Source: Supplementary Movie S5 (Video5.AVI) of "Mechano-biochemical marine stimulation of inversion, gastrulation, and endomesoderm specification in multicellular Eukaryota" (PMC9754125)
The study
The authors apply gentle, wave-like water flow to sea anemone embryos and to colonies of the choanoflagellate Choanoeca flexa, and test how the tissues respond and whether myosin II is involved. C. flexa forms curved sheets of cells held together by their collars; at rest the flagella point into the curve.

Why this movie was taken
It is the drug-treated member of a set of C. flexa movies (unstimulated, stimulated, stimulated with ethanol vehicle, stimulated with drug). The colony was given ML7, an inhibitor of myosin light chain kinase, for 30 min, then shaken for 2 min at 105 rpm, with rotation reversing every 2.5 s. The culture's bacteria do not support the light response. Single panel, transmitted light, greyscale, no fluorescent marker. The operator changes the focal plane during the movie. Frame interval and scale are not stated.

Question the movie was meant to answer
After shaking in the presence of ML7, what are the colony's shape, flagella position and movement?

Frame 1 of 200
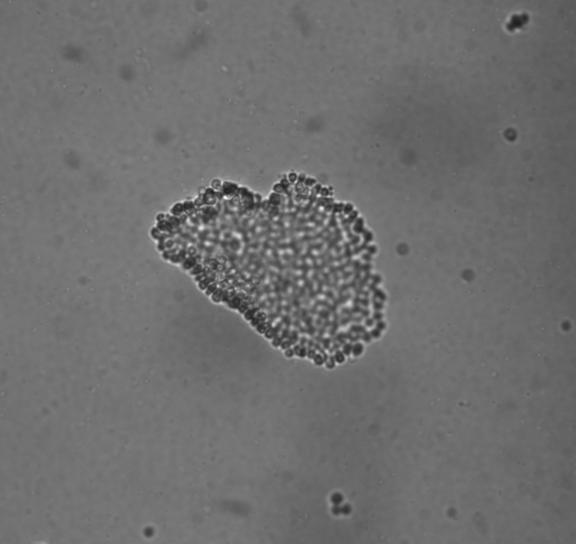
The system is a colony of the choanoflagellate Choanoeca flexa, a single-layered sheet of cells. Each cell has a rounded body and an apical flagellum ringed by a collar of microvilli, and neighbours are joined collar to collar. Because the links are apical, a change in collar geometry can bend the whole sheet. In other work, relaxed colonies keep their flagella inside the curve and feed well; on inversion, actomyosin contraction at the apical side of the cells helps flip the sheet so that the flagella point outward and the colony swims faster. Darkness can trigger this when bacteria supply the needed retinal, but these bacteria do not, so mechanical shaking is the stimulus being tested. ML7 should reduce myosin light chain phosphorylation and so myosin II activity, asking whether the response to flow needs it.

After shaking, the colony is a broad, notched, asymmetric sheet rather than a compact ball. Rim cells are sharp while central cells blur into a mottled lattice, so the sheet is probably curved in depth. Cell bodies form the outer border, with no visible fringe of collars or flagella beyond them, which fits a relaxed, flagella-in state. The flagella themselves are not resolved, and one frame cannot show swimming.

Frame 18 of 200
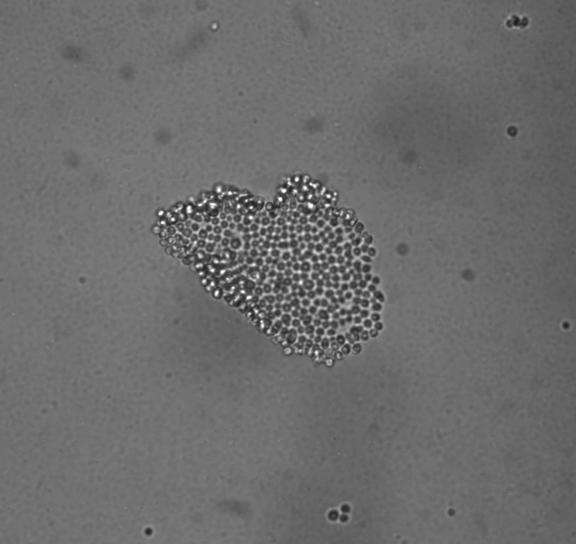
The colony holds its shape and position: it keeps the same broad, notched outline, with no sign of contracting into a ball, opening further, turning or swimming away. The stored frames evidently do not follow time order. Focal depth, the angle of a nearby trio of cells and the place of a lone cell all jump between neighbouring frames and jump back, so order alone cannot show what came first. The lone cell turns up on opposite sides of the colony and is probably swimming.

At the lower focal depth the central cells appear as a single layer of separate, fairly evenly spaced round bodies. This fits neighbours held by their collars rather than by contact between bodies. It also fits a relaxed sheet, whose bodies lie on the outer, convex face and so are spread apart; inversion would tend to crowd them on the inside.

No flagellar fringe extends beyond the rim at either depth. That absence is informative: in another movie of this study, of a colony without ML7 (probably the vehicle control), fine hair-like processes, evidently flagella, stand out all round the rim. Flagella-in is therefore likely here, although no single flagellum is resolved. Low myosin II activity under ML7 could explain this state.

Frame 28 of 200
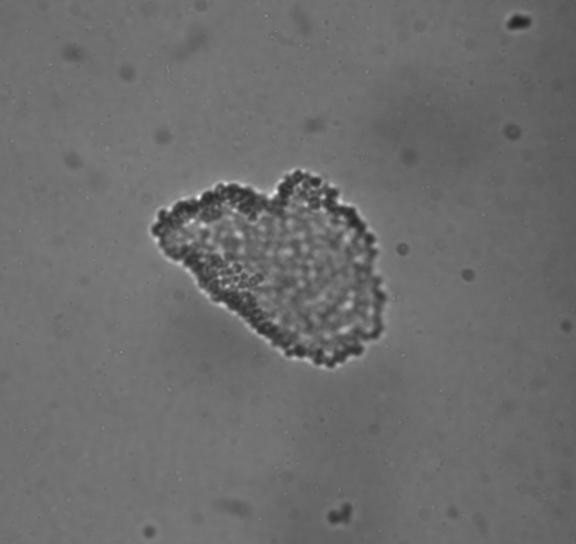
The colony still does not invert or swim away. Its notched outline and position stay fixed, so the darker, thicker-looking rim in the highest view is not a contracting margin but the same cells seen after refocusing.

The different focal depths help show how the sheet is bent. As focus rises, the central cells blur while the rim stays sharp; higher still, much of the rim softens while a patch of cells just inside one long side, and some in the small lobe, remain distinct. Those margins probably curl away from the flatter centre, making an uneven, shallow cup. Cells look crowded there probably because the sheet is seen steeply tilted, not because they have packed together.

Two single cells swim nearby while settled ones stay put. One follows a smooth path between the colony's blunt end and the water beside the trio, in steps of about one and a half cell widths; the other is at the opposite side of the field in the same frame, so they are different cells. The trio's angle shifts gradually along the first cell's path, so the trio is loosely held and may be nudged by the flow. ML7 has therefore not paralysed all flagella, although the colony's own remain unresolved.

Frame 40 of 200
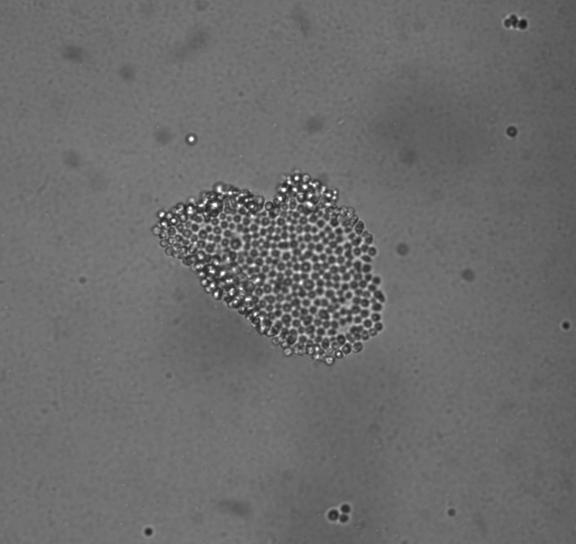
The colony remains an open, stationary sheet: it neither inverts nor contracts, and the central focal plane again reveals one layer of separate, evenly spaced cell bodies. The stable outline shows that the bright-centred cells in the small lobe and along two margins are out of focus, not newly altered. Those margins lie at another depth, while the opposite edge is nearly level with the centre, so the cup is curled unevenly.

Several loose cells, and the nearby trio, sharpen together with the central layer. The lone ones keep their places and have probably settled on the dish floor, which would place the colony's centre near it with the margins rising. The trio is less firmly held, because it shows two clearly different angles in these frames. A centre on the floor fits bodies on the convex face and flagella inside, but also means contact with the floor, not only low myosin II activity, could keep the colony from swimming.

Single cells turn up at widely separated places around the colony, at least two of them swimmers already met, strengthening the case that ML7 has not stopped all flagella. The colony's own flagella remain unresolved.

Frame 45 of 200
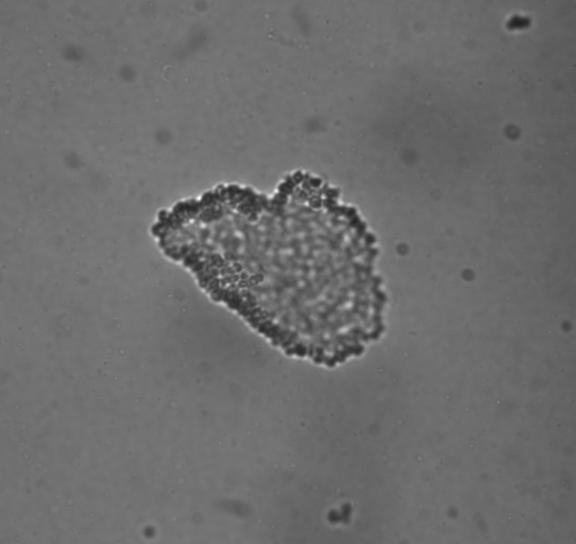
The colony still keeps its relaxed, open form, neither contracting nor inverting at any of the depths shown. Central cell bodies sharpen as one spaced layer, and beyond that plane nearly the whole rim defocuses together, least along the edge opposite the long side. In the current frame, at the other extreme, the centre is lost while the lobe and a patch inside the long side are sharpest. The margins therefore probably all curl the same way, making a shallow cup. The patch sits inward of the rim yet at least as far from the central plane, so it may fold partly back over the sheet, refining my earlier reading of simple tilt.

No fringe projects beyond the bodies at any depth, consistent with flagella inside, although they remain unresolved. Beyond the margin between pointed end and notch, a single cell seen above the low focal planes occupies points spread along one nearly straight line, about five cell widths long, so it is very probably swimming while the colony stays put. The frames do not show whether it is approaching or leaving. Low myosin II activity could explain the lack of inversion, but resting on the floor may also hinder swimming.

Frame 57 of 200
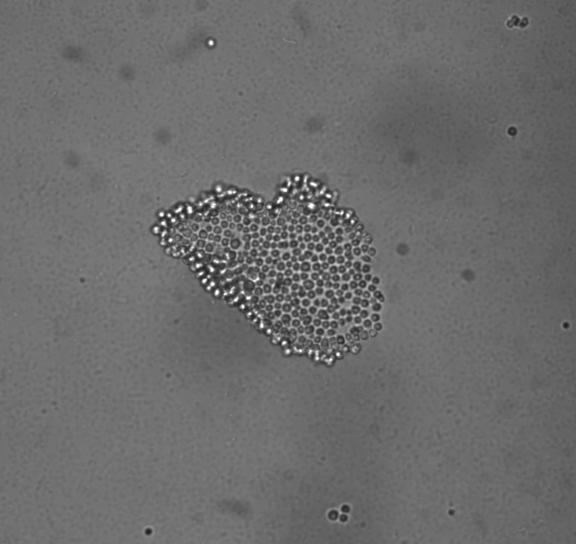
The colony stays in its open, relaxed form, neither contracting nor inverting. From the raised margins through the sheet's wall to the central layer, each focal level shows the same cells in the same places within an unchanged outline.

The intermediate level adds a side view of the wall. Along the long side, rim cells form a single row of oval bodies standing side by side, as expected where the sheet rises steeply. The patch inward of them is sharp only above this level and appears as bright, smeared shapes over the central layer in the last frame, supporting a margin folded partly back. Fine outlines beneath it could be collars or just defocused bodies. No flagella are resolved and no fringe extends outward, so flagella-in remains an inference.

A single cell crosses the water beyond the pointed end and notched side on one smooth, gently curving path of more than twenty cell widths, although its frames are stored out of order. It is almost certainly swimming. The bright cell in the last frame belongs to a different moment, since the focus and the trio's angle also differ, and need not be the same one. The colony stays put, consistent with weak myosin II activity or with contact with the floor.

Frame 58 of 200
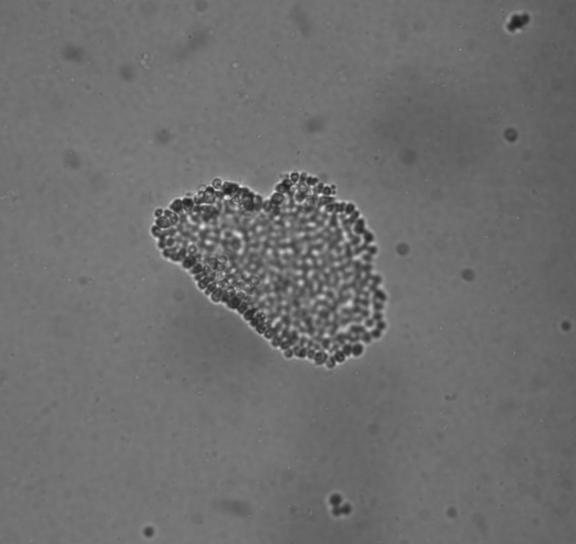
The colony keeps its open, uninverted form. Between these two frames the view changes from the central layer to the wall, so the rows of oval rim bodies along the long side and the cells of the lobe sharpen while the spaced central cells dissolve into a mottled lattice. The outline hardly changes between these depths, so the margins rise steeply without contracting inward. No fringe projects beyond the bodies, but the flagella remain unresolved and flagella-in is still an inference.

The trio differs between the two frames by roughly a quarter turn, its larger cell lying beside the pair in one and above it in the other, and the isolated cell beyond the colony is present only in the first. These two frames are therefore probably far apart in time, and the difference should not be read as a sudden spin or a sudden departure. The trio can turn as a unit, so it is loosely attached or free. The colony meanwhile looks the same at both moments, so it held its shape over that longer span, perhaps helped by floor contact.

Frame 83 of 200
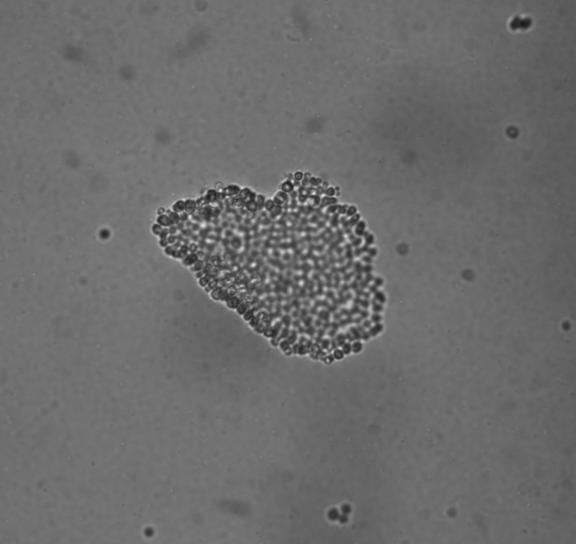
The colony still neither inverts nor travels, but its free margin moves. Among frames at wall level, the margin between the pointed end and the notch bulges in some and is flattened by up to about one cell width in others, while the lobe, notch and central lattice hold their places. A few frames lie nearer the central layer, where rim and lobe turn bright; those changes are focal. The margin's movement is too local for inversion, which would need bending across the whole sheet. Flow from beating flagella, or water motion, could push a floppy edge in this way. My earlier "stationary" therefore applies to the colony as a whole, not to its free margins.

Nearby, the trio appears at a graded series of angles, consistent with one slow turn seen in scrambled order rather than repeated spins. A single cell occupies successive points on a curve around the outside of the pointed end, a few cell widths away, and another lies on the long path across the field seen before. Both are probably swimming. Motility without inversion fits reduced myosin II activity, but does not prove it; the colony's flagella remain unresolved.

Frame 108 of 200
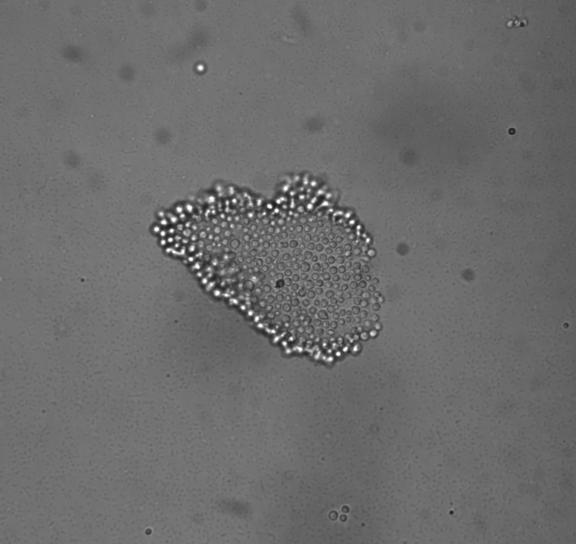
The colony remains the same relaxed, uninverted sheet. At every focal depth in this interval, from the wall to its lowest level in the last frame, the outline stays broad and notched and the raised rim and lobe reach about the same extent. The margin nearly opposite the long side fades into the central layer, again showing that the cup is shallow and uneven.

The central cells sharpen in the last frame together with tiny specks outside the colony, probably bacteria or debris on the dish floor. This strengthens the case that the centre rests on or very near the floor, which could itself limit swimming. A dark body among the central cells is unidentified, perhaps another floor speck.

The trio again appears at both of its extreme angles, but because the frames are out of time order this is not evidence of rocking. A single cell lies at several points just outside the pointed end at wall level, and a bright one lies well beyond the notched side when focus is low. Both are probably swimming, the second above the plane of focus. The flagella remain unresolved, so their inward position is still inferred, and weak myosin II activity remains one explanation for the lack of inversion.

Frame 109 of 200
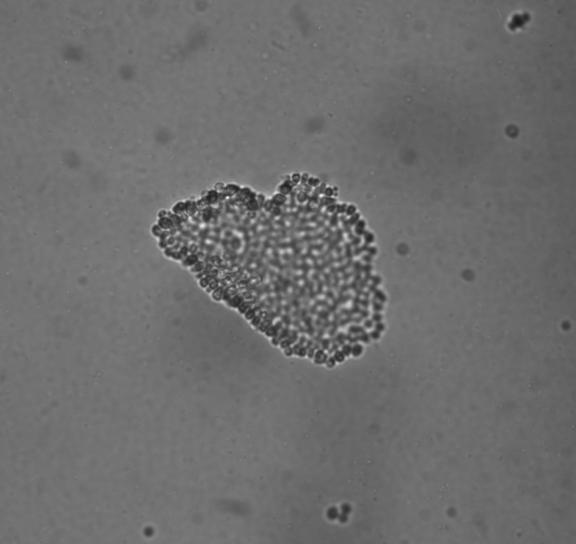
The colony remains an open, relaxed, uninverted sheet. Between these two frames, the view rises from the floor-level centre to the raised wall. The rim bodies sharpen into a nearly continuous border while the spaced central cells dissolve into the lattice, so their darkening and apparent crowding are not contraction. Cells on the low margin opposite the long side sit up to about half a cell width farther out at this level. That margin probably flares outward as it rises, although passive flexing could do the same. Inversion would instead require the sheet to bend the other way.

The dark body among the central cells vanishes along with the floor specks, supporting the idea that it lies at floor level. The bright cell beyond the notched side is absent here, but this frame probably comes from another moment, so its departure is not seen. No outward fringe appears, and the colony's flagella remain unresolved.

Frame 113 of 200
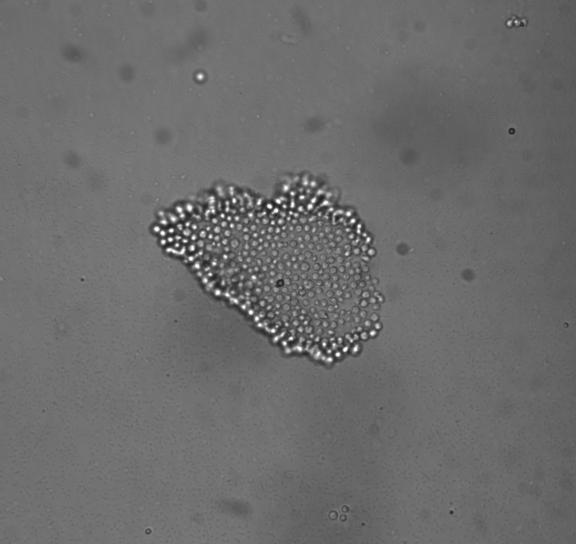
The colony remains the same relaxed, uninverted sheet. At the floor-level focus of the last frame, the spaced central bodies resolve again within an almost unchanged outline. The rim and lobe cells turn into bright, blurred spots because they lie above the focal plane. The dark body beneath the centre reappears in the same place, sharp with the floor specks, so it probably is debris or a bacterium on the floor.

One body within the sheet is larger than its neighbours and can be followed at every level, including as the ring seen in the lattice. It may be a cell preparing to divide, but size alone cannot show this.

A single cell lies near the margin between pointed end and notch at the intermediate depths, and about ten cell widths farther out in the last frame, bright like the raised cells. These points fall on the straight line this swimmer has already traced, so it probably swims above the floor, towards or away from the colony. The trio and the distant clump differ in angle among these frames, but as the frames are not in time order that is not rocking. Motility thus persists under ML7 without colony inversion; the colony's own flagella remain unresolved.

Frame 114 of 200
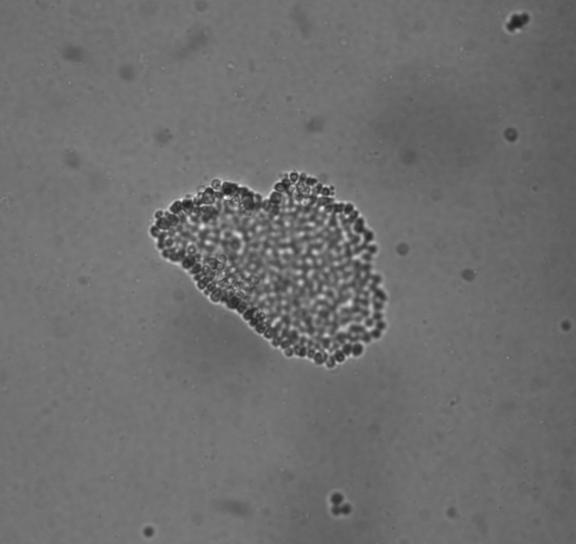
The colony is still an open, uninverted cup. The view has changed from the floor-level centre to the raised wall, so the rim and lobe bodies sharpen and the spaced central cells dissolve into the lattice, with no contraction. Along the margin opposite the long side, several cells again sit slightly farther out at this higher level, as they did at the last such step. That repeat favours a margin that really flares as it rises over chance flexing, although the shift is small.

The trio and the distant clump both stand at clearly different angles from the last frame, and the single cell is absent. Two loose groups and a swimmer changing at once, together with the focus, mean that these frames are probably far apart in time rather than that either group has spun. The colony's shape is the same at both moments.

No fringe extends outward from the rim, but the colony's flagella are unresolved, so flagella-in remains an inference.

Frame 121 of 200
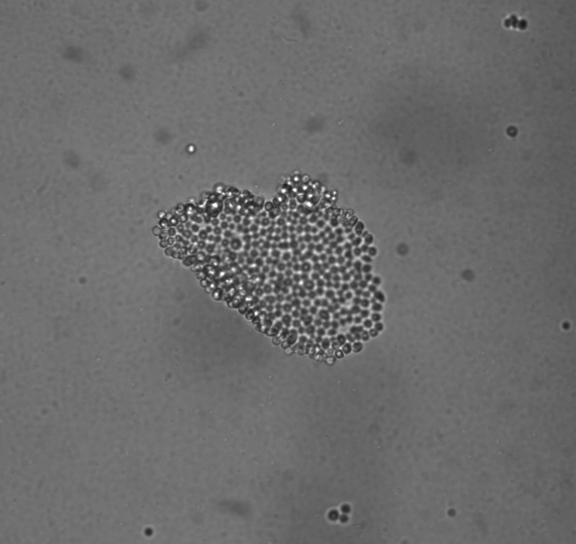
The colony remains a relaxed, uninverted cup. Most of these frames show the raised wall; the last shows the spaced central layer, leaving rim and lobe cells as bright spots above the plane, with almost no change in outline.

At wall level, the margin beside the notch sits slightly farther in whenever the trio has its later-looking angle, with the larger cell beside the pair, and farther out when that cell lies above the pair. Cells inside the long side also differ a little. Margin position and trio angle thus go together because both mark the moment at which a frame was taken, not because the margin is flicking back and forth. The movement is small and local, without the bend across the sheet that inversion would require.

One frame catches a single cell between the colony and the trio, on the path of the swimmer that passed there, and in the last frame a bright one lies off the notched margin. The second probably swims above the floor. Both are evidence for persistent motility under ML7. The colony's own flagella remain unresolved.

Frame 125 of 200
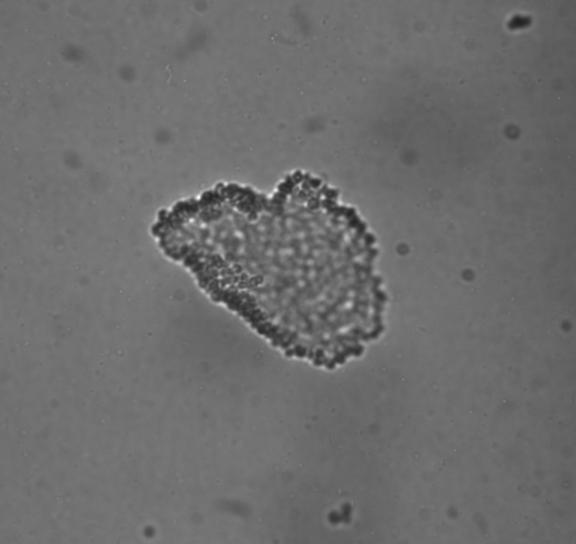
The colony remains the same relaxed, uninverted cup. The spaced central layer, the wall and finally a level above most of the rim are shown in turn, while cells reappear in the same places. The central sheet therefore neither buckled nor crowded.

At the highest level, a short tongue of separate round bodies inside the long side sharpens above the lost central layer, with a few inner cells of the lobe. This strengthens the idea that parts of the margin curl back over the cup, although the join between tongue and wall is not resolved.

The bright single cell is absent at wall level and, at the central level, lies about three cell widths closer to the notched margin than before, again on its established line, so it is very probably swimming. The trio keeps nearly the same angle. The distant clump looks level here in some frames, but its angle also differs among frames at one focal depth, so it really turns as well as blurring. The colony's flagella remain unresolved.

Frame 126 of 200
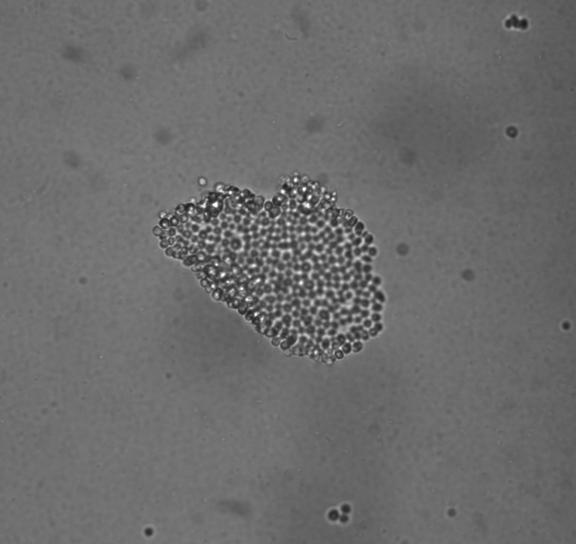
The colony is still the same relaxed, uninverted cup. Between these frames, the view drops from the top of the wall to the central sheet, so the spaced bodies replace the mottled lattice while the outline barely changes. Where the tongue of round cells stood out inside the long side, bright, smeared shapes now overlie the central layer at the same place, which again fits a margin curled back over the cup. Cells at the lobe and at the far end of the long side turn bright and pale, so that end also rises. The margin between them keeps dark, distinct bodies and is the lowest part of the rim.

A bright single cell now lies about one cell width outside the margin between the pointed end and the notch. It falls near the inner end of the line traced by the swimmer seen at this side, so it is probably the same cell close to the colony. The trio and the distant clump keep nearly the same angles in both frames, so these two moments may be fairly close in time. The colony's flagella remain unresolved.

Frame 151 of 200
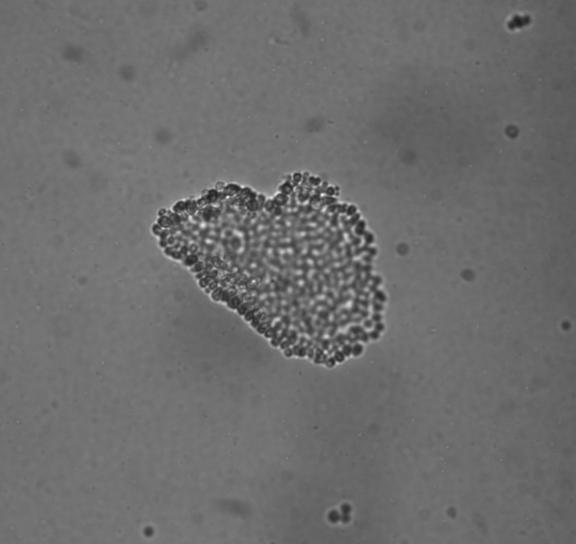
The colony stays a relaxed, uninverted cup. Apart from a few early frames near the central layer and floor and one above the rim, focus stays on the wall, so these frames test for motion at similar depth. The rim cells keep their order and the notch stays open. The margin beside the notch and, less so, the long side take slightly different positions in different frames, which is flexing without the sheet-wide bend inversion would need. Just inside the long side, fine ring-like outlines differ from frame to frame; they could be collars facing into the cup or small, partly focused bodies curled over it.

The trio appears at two groups of angles, but since the frames are not in time order this does not mean that it turned and returned. No fringe extends beyond the rim.

A bright single cell lies beyond the notched side in the early low-focus frames, and another dark one lies on the long path across the field at wall level. Both are probably swimming. Motility thus persists under ML7, while the colony's own flagella remain unresolved.

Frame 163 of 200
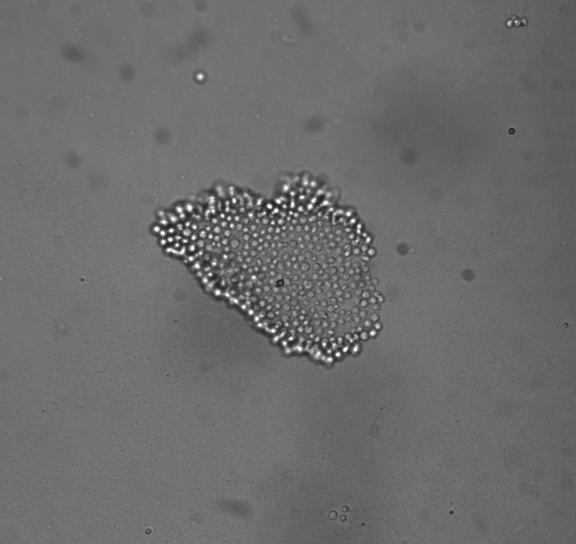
The colony stays a relaxed, uninverted cup at wall level, at the central layer and at the floor. Between the two lower levels the central bodies look large, dark and nearly touching in one, and small, pale and well separated in the other. Their positions and the outline hardly change, so this apparent loosening is optical and not relaxation of a contracted sheet.

The lowest view also maps the cup. Cells in the centre and along part of the margin opposite the long side lie nearest focus, while the pointed end, long side and lobe turn bright because they rise. The trio and several lone cells sharpen with the central layer, supporting its closeness to the floor. This lowest picture is an exact repeat of the earlier floor view, so it confirms what was seen there but adds no new moment.

The trio's differing angles before it again reflect scrambled order. A lone cell between colony and trio, and another far beyond the pointed end, lie on the paths of the two wall-level swimmers. The bright cell beyond the notched side is the one in the repeated picture. The colony's flagella remain unresolved.

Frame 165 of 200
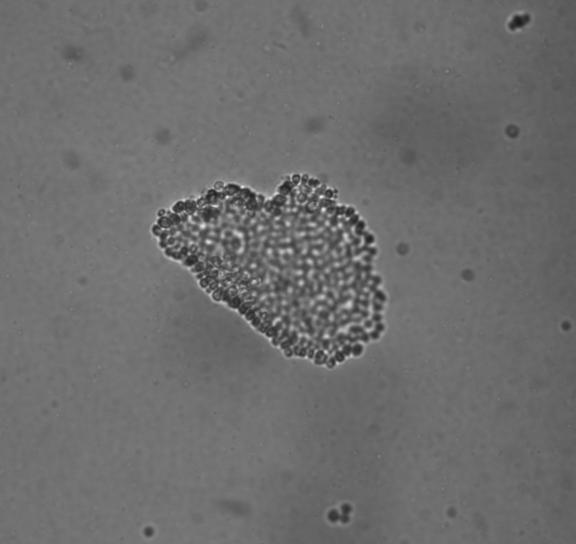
The colony remains a relaxed, uninverted cup from the floor through the central sheet to the raised wall. Central bodies look pale, then dark and distinct, then dissolve into the lattice, while keeping their spacing; the rim and notch also hold their form, so no contraction is involved. The trio changes contrast in step with the central cells, placing the sheet's centre at about the height of these settled cells. Margin cells opposite the long side sharpen with that layer, then lie slightly farther out at wall level, again suggesting a small outward flare.

Beyond the notched side, the bright single cell stands about three cell widths farther from the colony in the second of these frames than in the first, on the same line as before, which makes swimming very likely. Its absence from the last, wall-level frame proves nothing, as that frame probably comes from another moment. Motility thus probably persists under ML7 without colony inversion. The colony's flagella remain unresolved.

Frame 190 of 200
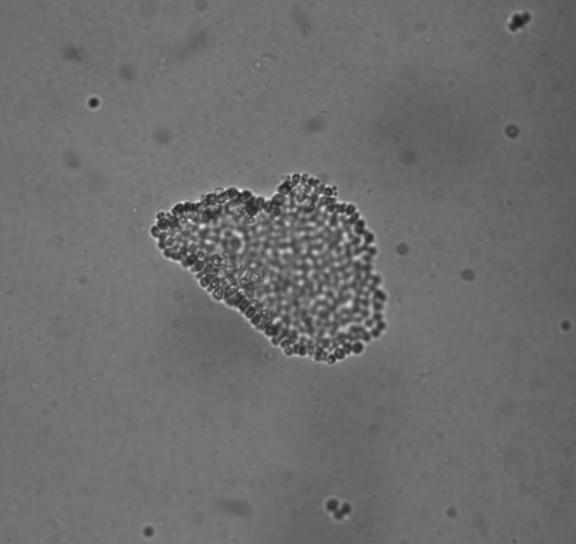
The colony stays a relaxed, uninverted cup, mostly viewed at wall level, but the margin between the pointed end and the notch changes shape. It bulges outward in most frames and is flattened inward by about one cell width in others, while the lattice, notch and lobe hold position. So local a change is not inversion.

The clearest swimmer so far explains much of this interval. A single cell travels along one smooth path linking the open water beyond the blunt end, the rim of that end, which it skims, and the water beside the trio, while settled cells stay still. The frames are stored out of order, but each fits one place on the path, in steps of about one and a half cell widths. A second cell lies on its own path beyond the pointed end.

The trio has its larger cell above the pair while the first cell nears and rounds the colony, and is turned by the time the second is seen; the margin is bulged and then flattened over the same span. The two therefore change together slowly, perhaps because of shared water motion, rather than one long before the other. ML7 leaves at least some flagella working, but the colony's own remain unresolved.

